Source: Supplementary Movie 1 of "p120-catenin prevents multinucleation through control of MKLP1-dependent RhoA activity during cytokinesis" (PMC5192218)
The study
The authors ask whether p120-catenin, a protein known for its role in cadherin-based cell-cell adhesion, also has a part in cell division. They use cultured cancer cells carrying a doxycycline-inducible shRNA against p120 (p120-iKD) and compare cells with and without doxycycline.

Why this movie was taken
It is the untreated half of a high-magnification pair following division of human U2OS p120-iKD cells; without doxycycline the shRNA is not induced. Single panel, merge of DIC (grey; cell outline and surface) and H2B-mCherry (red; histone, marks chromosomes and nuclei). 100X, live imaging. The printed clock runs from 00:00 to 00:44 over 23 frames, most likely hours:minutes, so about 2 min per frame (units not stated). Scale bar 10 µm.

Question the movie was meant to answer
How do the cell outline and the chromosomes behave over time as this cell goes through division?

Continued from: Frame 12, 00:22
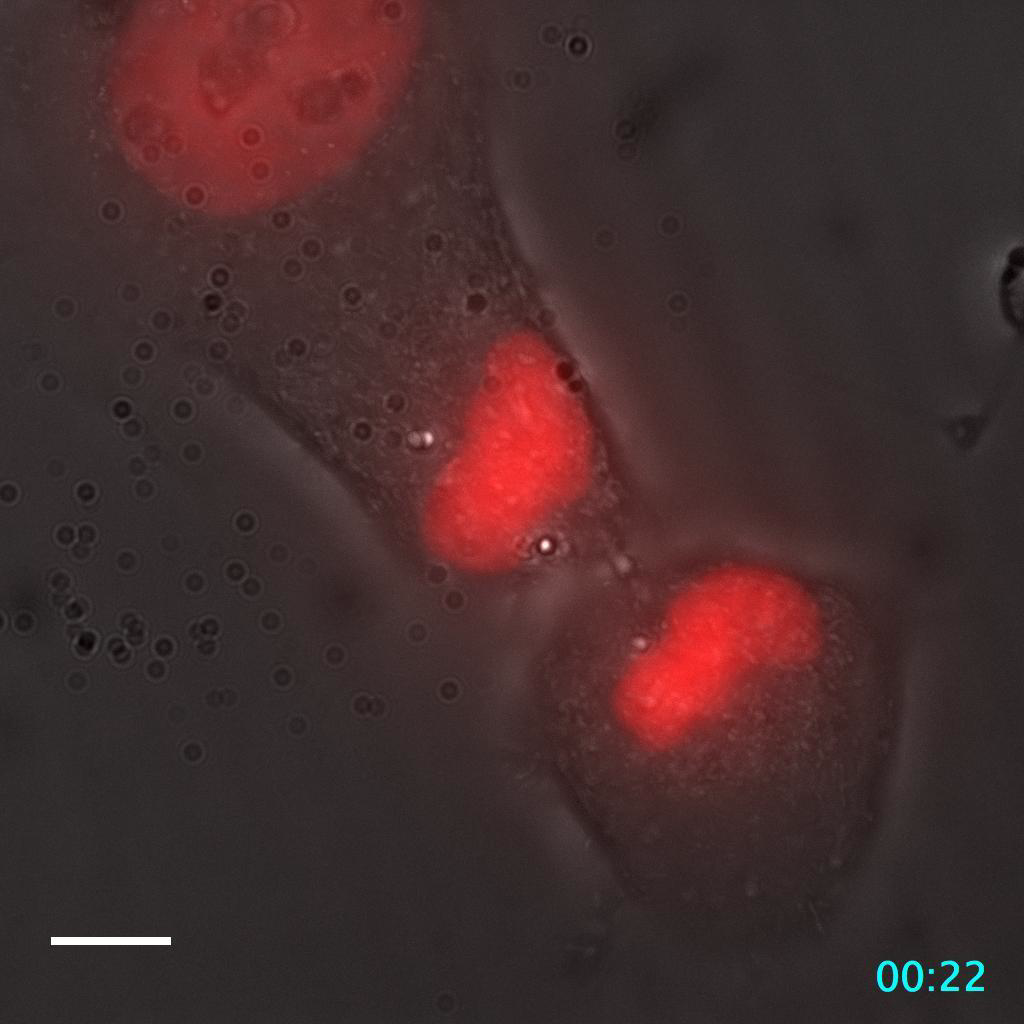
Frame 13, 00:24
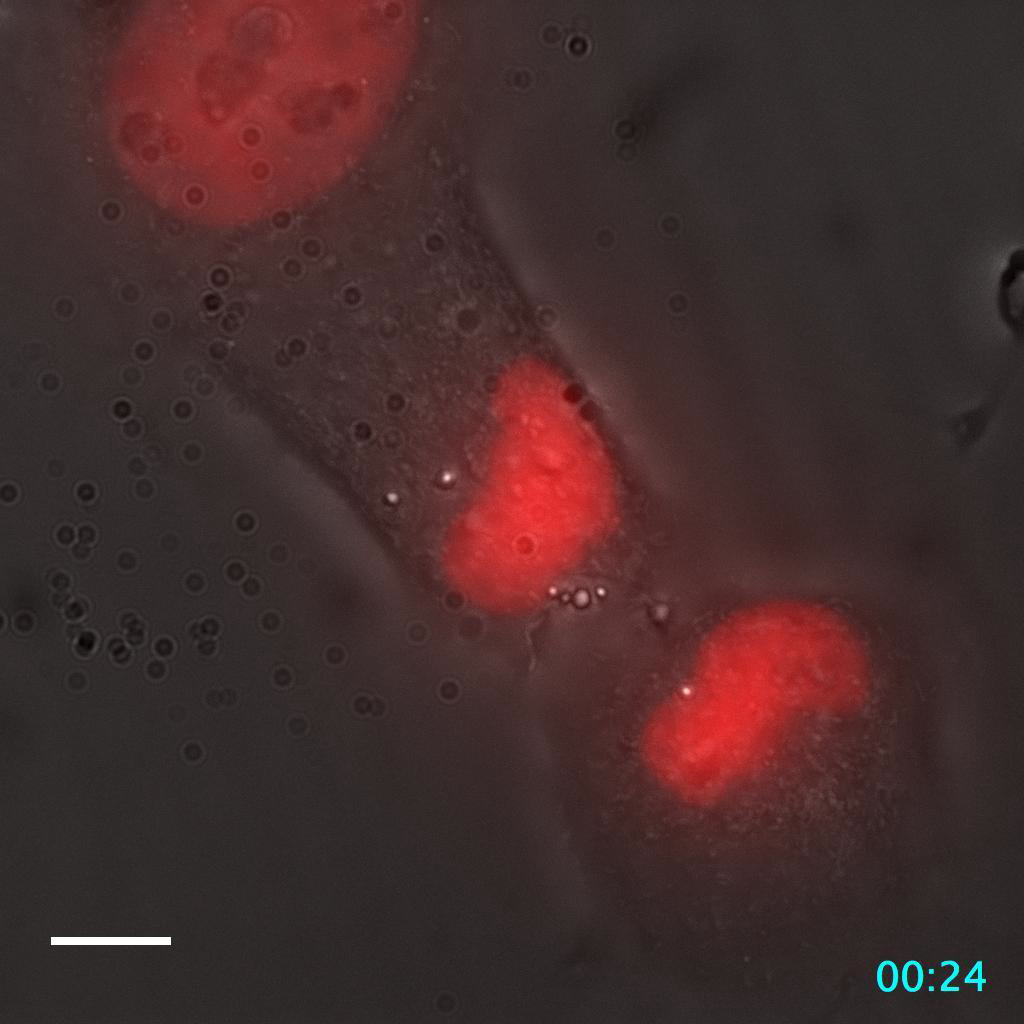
The distal daughter is flattening further, and both daughters keep moving while still apparently joined. The distal outline has lost most of its contrast and merges into a broad, faint margin, as expected of a thinning cell on new adhesions, though a slight focus change probably exaggerates this.

The distal chromatin moved about 5 µm and the proximal about 3.5 µm the same way, widening their separation from about 23 to 24 µm. The stall at 00:22 was therefore brief, and the distal daughter's lead fits it towing its sister.

The small refractile body has stayed at the neck between the daughters while travelling about 5 µm, though it now lies nearer the distal chromatin. Staying at the neck strengthens the midbody reading over a drifting granule, although a microtubule or midbody marker would be needed to confirm it. A deep notch still separates the cells beside it.

H2B-mCherry is dimmer and more unevenly textured in both enlarging masses, while the neighbour's nucleus keeps its brightness. Decondensation and flattening therefore explain this better than bleaching. Refractile granules have regrouped beside the proximal chromatin; they are probably lipid droplets or vesicles carried by recovering interphase transport.

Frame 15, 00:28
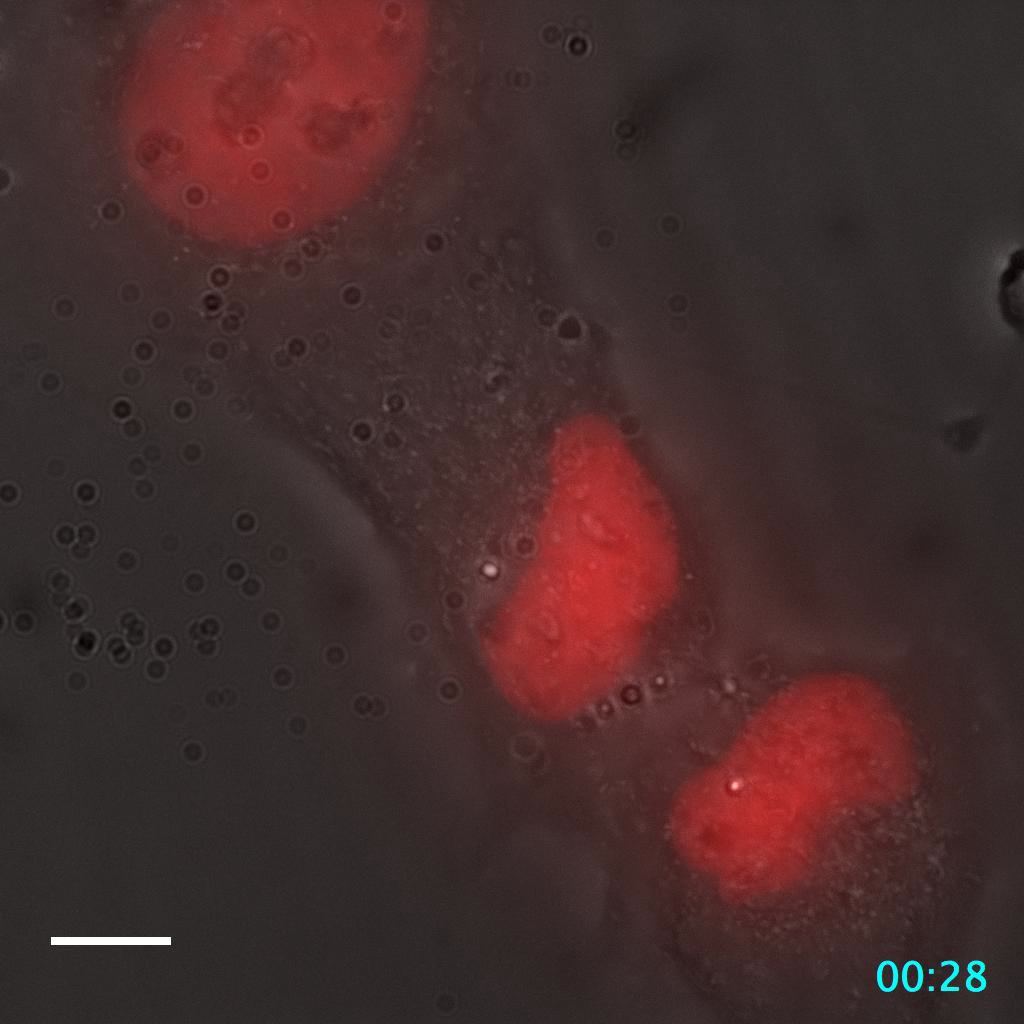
Both daughters are flattening while their chromatin expands into interphase-like nuclei. The proximal H2B-mCherry mass lengthened by 4-5 µm at similar width, and the distal one grew slightly in both directions. Both dimmed by about a fifth while the neighbour's nucleus kept its brightness, so bleaching is not the cause. Decondensing chromatin inside a re-formed, importing envelope fits, although cell flattening would also spread and dim it. Darker patches in the distal nucleus could be early nucleoli, but they are not yet distinct. The proximal daughter's flanks have lost much of their relief, as expected when a rounded cell thins onto its adhesions.

Both nuclei moved about 8 µm the same way, holding roughly 24-25 µm separation, so the distal daughter no longer leads; the proximal one is probably crawling too. The neighbour's nucleus followed by about 2 µm while a fixed body elsewhere stayed within about 0.3 µm, so this is not drift.

The presumed midbody travelled along, still at the corner where the two daughters meet. A notch remains on each flank there, and thin sheets are starting to spread across one of them. The daughters are therefore still shaped as two cells, although abscission cannot be judged here.

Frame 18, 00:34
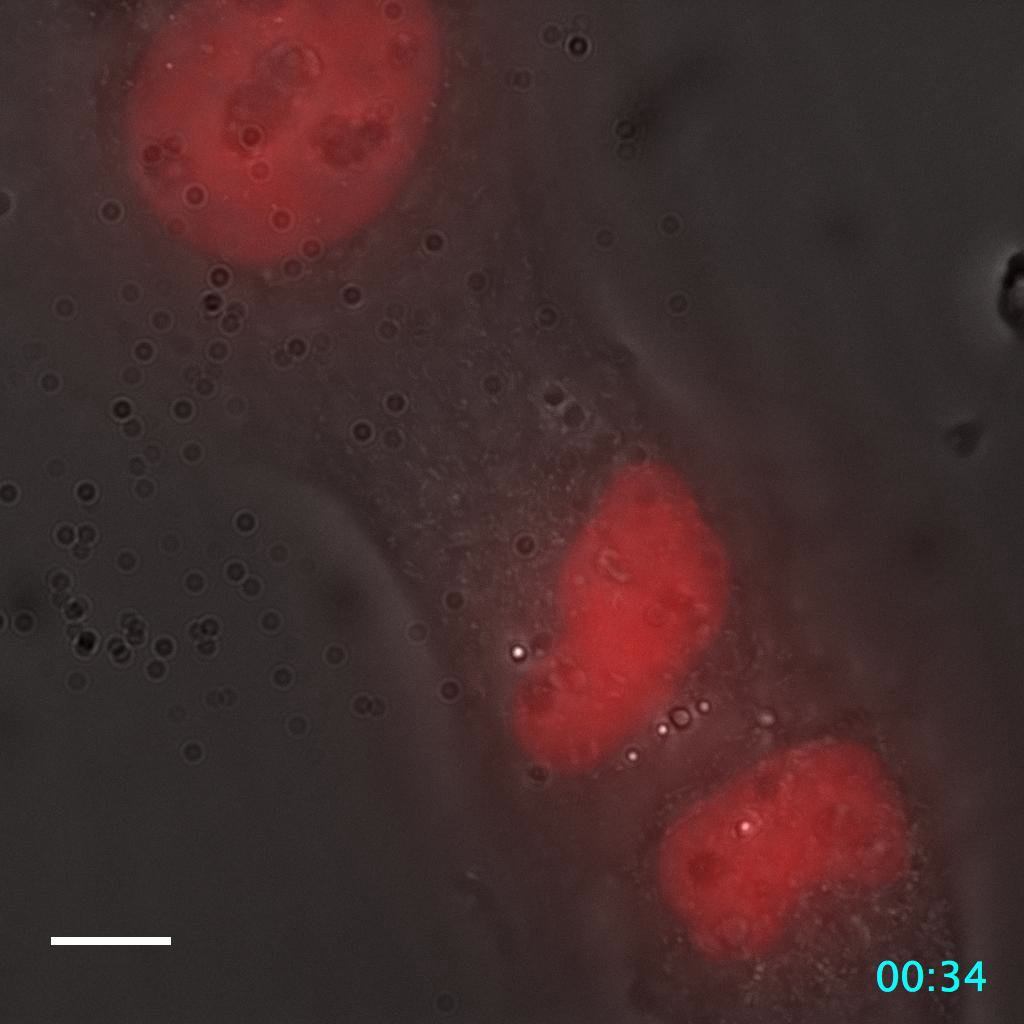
The daughters are now rebuilding interphase nuclei while moving away from the neighbour. Darker patches have become more distinct in the distal nucleus and are beginning to show in the proximal one. They are probably nucleoli forming as rRNA transcription resumes, though a nucleolar marker would be needed to confirm it. The proximal nucleus changed shape more than size: its far lobe broadened from about 11 to 13 µm while the lobe nearer its sister narrowed by about 1 µm, and its outline grew by only about 8%. Rotation or local squeezing may add to any import-driven swelling. The distal nucleus hardly grew, so expansion is slowing. H2B-mCherry dimmed by roughly another tenth, against about 3% in the neighbour's interphase nucleus, so photobleaching explains only a small part.

Both nuclei moved about 5 µm, slower than before, and their separation eased from about 24 to 22 µm. The proximal daughter is therefore not simply towed. The presumed midbody persists at their junction. The notch on one flank is now almost filled by thin spreading margins, yet a curved edge still outlines the distal daughter's granular cytoplasm just beneath the row of granules. That fits overlapping cells better than a reopened furrow; abscission remains unresolved.

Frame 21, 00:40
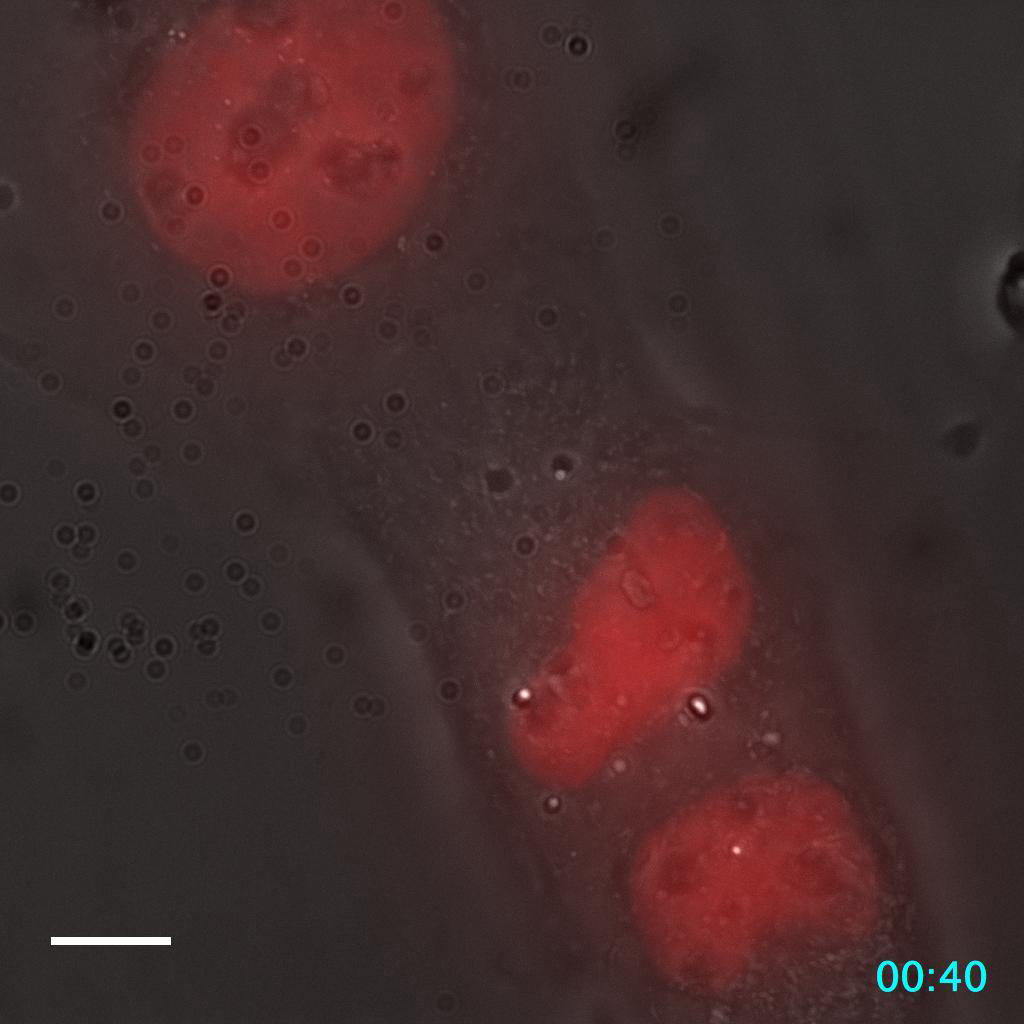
The daughters have settled into early interphase, and their shared movement has slowed. Over six minutes the proximal nucleus advanced about 2 µm and the distal one 3-4 µm, mostly in the first four minutes and partly sideways, so they closed from about 22 to 21 µm; neither is clearly towing the other. The neighbour's nucleus followed by about 2 µm while fixed bodies elsewhere stayed within about 0.2 µm. The cell margin behind the proximal daughter drew inward by about 3 µm, as in a group retracting its rear as it crawls. Farther forward the opposite happened: beside the presumed midbody a thin sheet spread across the last recess, leaving the flank straight by 00:40.

Nuclear growth has levelled off, although the distal nucleus shortened by about 2 µm and looks rounder. Both nuclei still have an indentation facing away from the sister, probably inherited from chromatin curving around each spindle pole in telophase; no centrosome marker tests this. The nucleolus-like patches persist, but some rings over the proximal nucleus look like overlying vesicles.

One granule between the nuclei looks brighter and some small ones are no longer resolved beside it, through clustering or focus, while others stay separate. The presumed midbody persists, leaving abscission unresolved.

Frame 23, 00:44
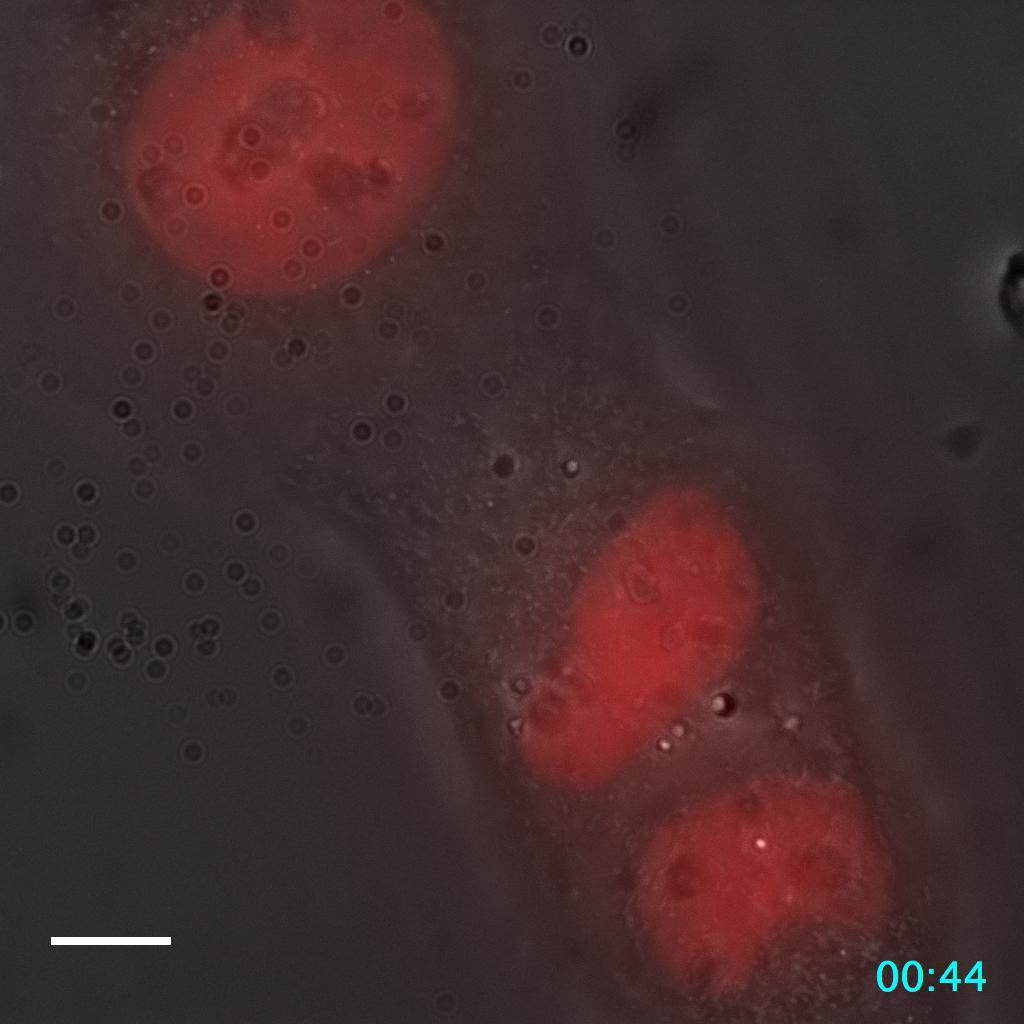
The two nuclei have almost stopped moving, advancing less than 1 µm in four minutes at a steady separation of about 21 µm, so the shared migration has largely ended. Nuclear outlines barely changed, while a few nucleolus-like patches became slightly better defined, consistent with continuing early-interphase assembly.

Cytoplasmic traffic stays active: small granules beside the proximal nucleus moved by about 3-4 µm, mainly in the first two minutes. The large body between the nuclei changed from bright-centred to ring-like to half dark, and small granules again lie apart from it, so its earlier brightening was more likely transient clustering or focus than fusion.

The outer flanks now run past both nuclei without a notch, and no membrane boundary is distinguishable between them. Spreading margins filled the notches gradually while the presumed midbody stayed in place at the junction; it is still there. Flat, overlapping daughters, perhaps joined by a persisting midbody, are therefore the better reading than a regressed furrow, which would open where the bridge was. The movie shows clean segregation and near-complete ingression; without membrane or midbody markers, it does not establish abscission or lasting separation.

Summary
Spindle and cortex work together in this U2OS cell: chromosomes are aligned and pulled apart while actomyosin rounds, cleaves and then relaxes the cell. At 00:00 the rounded cell, about 33 µm across, held condensed chromatin near the equator under a smooth cortex. The mass rounded by 00:08, and at 00:10 two sister sets lay about 12 µm apart with a furrow already between them. That furrow, probably RhoA-driven, narrowed from about 23 µm to 9 µm by 00:14 and 1–2 µm by 00:18, with no chromatin in the bridge. The proximal daughter probably began to re-spread at about 00:12, before the furrow closed; the distal one followed from 00:20. From 00:20–00:22 chromatin enlarged and its H2B signal then softened and dimmed while the neighbour's nucleus held its brightness until about 00:30, so decondensation and flattening, not bleaching, explain most of it. Nucleolus-like patches became distinct by 00:34. The daughters moved away from the neighbour together until about 00:40. By 00:44 two interphase-like nuclei lay about 21 µm apart, with no resolvable boundary between them.

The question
The movie answers the question clearly for chromosomes and largely for the cell outline. Chromatin separates into two masses without a visible bridge or lagging piece in the neck (00:10–00:18), then forms one nucleus per side (00:28–00:44). The outline stays smooth through metaphase, elongates and furrows between the sister sets at 00:10, shows only small polar blebs and ruffles through 00:14, and nearly closes by 00:18. Spreading margins then fill the notches beside the neck gradually, mostly between 00:26 and 00:40, so abscission is not shown, and late furrow regression is unlikely but not excluded. The companion movie listed as doxycycline-treated looks very different: its cell throws out large blebs from anaphase through cytokinesis, and its sister sets come close together again after separating. The calm outline here fits the untreated label, although one cell of each cannot measure p120's role.

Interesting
The daughters re-spread unequally. From about 00:12 the proximal daughter, beside the neighbour, puts out a thin sheet while its sister is still round at 00:18. Contact or cadherin adhesion may speed flattening, or spindle tilt may have left the sister higher. The asymmetry is clear, its cause uncertain. Test isolated versus touching pairs, cadherin blockade and 3D imaging.

The dividing pair and its neighbour displace each other. The neighbour's nucleus shifted back by about 8 µm between 00:08 and 00:18, as the pair elongated, then returned by about 6–7 µm by 00:44, while fixed bodies elsewhere moved less than 1 µm. Both daughter nuclei meanwhile travelled about 22–23 µm, at about 2 µm/min until 00:28 and more slowly after. They moved toward the side where fine fibres had appeared in metaphase. In other cells daughters re-spread along retraction fibres into the mother's footprint [PMC7614879]; shared crawling, bridge tension and pushing by the neighbour remain possible. Traction-force imaging, bridge laser-cutting and divisions without neighbours would separate them.

A small refractile body can be followed at the junction from the bridge at 00:20 to 00:44, even after the flanks have become straight. It is probably a midbody under overlapping margins, with moderate confidence. Membrane, tubulin and CEP55 or Mklp1 markers, followed for hours with and without p120, would decide.

